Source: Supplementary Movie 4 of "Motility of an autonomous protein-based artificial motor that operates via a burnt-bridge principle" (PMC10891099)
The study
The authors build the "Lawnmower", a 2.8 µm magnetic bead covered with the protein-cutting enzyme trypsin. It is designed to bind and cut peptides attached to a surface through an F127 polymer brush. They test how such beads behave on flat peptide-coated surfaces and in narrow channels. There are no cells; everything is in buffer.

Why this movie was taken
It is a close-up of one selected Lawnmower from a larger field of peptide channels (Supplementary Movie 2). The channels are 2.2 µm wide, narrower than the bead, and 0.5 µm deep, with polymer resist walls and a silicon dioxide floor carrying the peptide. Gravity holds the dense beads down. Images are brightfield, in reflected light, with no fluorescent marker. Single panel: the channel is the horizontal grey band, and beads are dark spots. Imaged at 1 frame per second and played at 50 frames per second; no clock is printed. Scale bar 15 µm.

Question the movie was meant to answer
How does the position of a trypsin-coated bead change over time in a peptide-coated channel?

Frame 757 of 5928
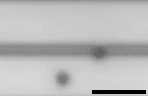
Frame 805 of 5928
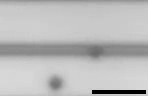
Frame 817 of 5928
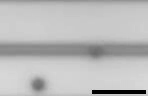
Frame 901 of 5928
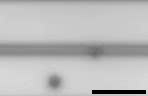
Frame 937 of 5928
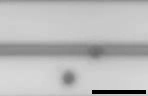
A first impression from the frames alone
The held bead's off-axis position may lift it out of reach of the floor peptide. Seen: at frame 757 the leader lies about 0.6-0.7 µm from the channel axis and looks darker. It then stops and stays roughly 0.4-0.5 µm off axis on the same side, whereas at frames 339-733 it lies close to the axis. Calculation from nominal geometry: a 2.8 µm sphere touches the floor of a 2.2 µm wide, 0.5 µm deep groove only when almost perfectly centred. Pivoting on one rim with a 0.4-0.5 µm offset would raise its lowest point about 0.3-0.4 µm above the floor, far beyond a peptide on a polymer brush. Inference: either the hold is on the resist rim or wall rather than on floor peptide, or the real groove is wider than stated. The dark band looks about 3 µm wide, though blurred. At that width a bead could rest on the floor against one wall with about 0.4 µm of sideways play. These alternatives change what the arrest means. The offset could also be partly optical, and the bead looks off axis again at frame 5917 while mobile, so offset alone does not define the hold.

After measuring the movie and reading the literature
A stalled bead sits against one channel side
During its roughly 79-minute stall this enzyme-coated bead sat about half a micrometre to one side of its usual path, as did 3 of 7 stalled beads checked, but nothing measured here shows whether it was lifted off the peptide floor.

What cannot be decided comes first: no movie here gives bead height, groove profile or contact chemistry, so whether the stalled bead was lifted off the peptide is untested.

The Lawnmower is meant to walk by binding and cutting peptide on a channel floor, so where a stalled bead touches matters. The reader saw the leader stop off axis and argued that the stated groove would then keep it away from the peptide.

The displacement is real for this bead. While moving it wanders across the channel (median +0.32 µm, sd 0.30). From about frame 810 to 5530 it stays at +0.80 µm with sd 0.08, then wanders again. Brief mobile visits reach that side, never for more than two sampled frames in a row. A real bead image inserted into the empty channel showed that the fit is unbiased at centre and slightly underestimates displacement. No mark is visible at the site beforehand.

The lifting argument is correct only for ideal sharp walls: 0.5 µm off axis would raise the lowest point 0.37 µm, against a 12 nm lawn. The same geometry and the bead's weight predict a lateral sd near 0.11 µm for a free bead, whereas the mobile leader shows 0.25-0.29 µm and Movie 2 beads 0.35 µm. A groove behaving as if about 3 µm wide, or rounded, would explain this and let a bead beside a wall stay near the floor. Against that, the authors verified 2.2 µm by AFM, and motor binding or rim riding could also widen the spread. Bare-channel beads spread too, but that movie drifts about 0.24 µm, uncorrected, so it is weak support.

Darkness evidence is mixed. The hold is not clearly darker than mobile frames at the same offset, yet is slightly darker in one offset bin and flickers dark as offset grows. One other held bead looks perched on a rim.

Being off axis does not define a stall. Of 7 single held beads, 3 are off axis, on either side, and 4 are not; selection was by eye with a cut-off set afterwards.

The paper reports the stalls, attributes them to polyvalent binding and draws the bead centred. I found no lateral plot; Supp. Fig. 12 and 16 were read as captions only. Wall-side capture in a more forgiving groove is my preferred reading (48%); rim or wall attachment remains open (32%). This is a caution about 'immotile', not evidence for a mechanism.

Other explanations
1. Held on resist rim or wall, floor out of reach (about 32%). For: nominal geometry puts the bead bottom 0.37 µm up at 0.5 µm offset and 0.47 µm at 0.8 µm, against a 12 nm lawn; dark flickers track offset; one Movie 2 held bead (-0.69 µm) is very dark (0.83-0.93) and overhangs its rim. Against: no clear sustained darkening of the leader; free beads move over the resist (provided stills); lawn is reported only in channels, although Supp. Fig. 14 cannot resolve the wall.
2. Local defect or debris (about 12%). For: one fixed site for about 4,700 frames. Against: no visible defect before arrival; a sub-resolution one is possible.
3. Optical shift or illumination asymmetry only (about 8%). For: common positive mobile bias. Against: same bead shifts 0.48 µm between phases; fit has zero bias at centre; Movie 2 has held beads on both sides; axis row varies by only about 0.2-0.3 px over the hold.

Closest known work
Nearest opened: PMC10891099 (the source; passages, Fig. 2, supplements). Same beads and stalls, explained by polyvalent binding. Left as new: the lateral position of stalled beads (3 of 7 off axis), cause unknown.
No other paper was opened in full. Search-result openings only: PMC4748132, Topographical pathways guide chemical microswimmers: spherical colloids dock at and follow submicrometre step edges; similar contact, but self-propelled and not stalled in a groove. PMC4686856, Boundaries can steer active Janus spheres: wall guidance, no binding stall. PMC6026194, particle mobility sensing: tethering changes bead mobility, no groove. PMC9228586, polyvalent burnt-bridge hub: model only.
8 searches gave no off-axis stall of a burnt-bridge bead; this is a limited search.

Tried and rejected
Raw residual centroid (1.05 µm): biased by the dark channel; replaced by the calibrated mixing fit. First calibration failed on empty windows. Darkness as height: uncalibrated, gives mixed evidence. Channel image width as groove width: rejected, blur. First field tracking timed out without output. Movie 5 spread as a clean control: downgraded, uncorrected drift. The automatic Movie 2 held list includes clusters and out-of-channel beads; only isolated beads confirmed by eye were counted, and a hold at +1.02 µm near a channel end (sd 0.19) was not counted. The follower held at the crop edge was not measured because it is cut by the frame.

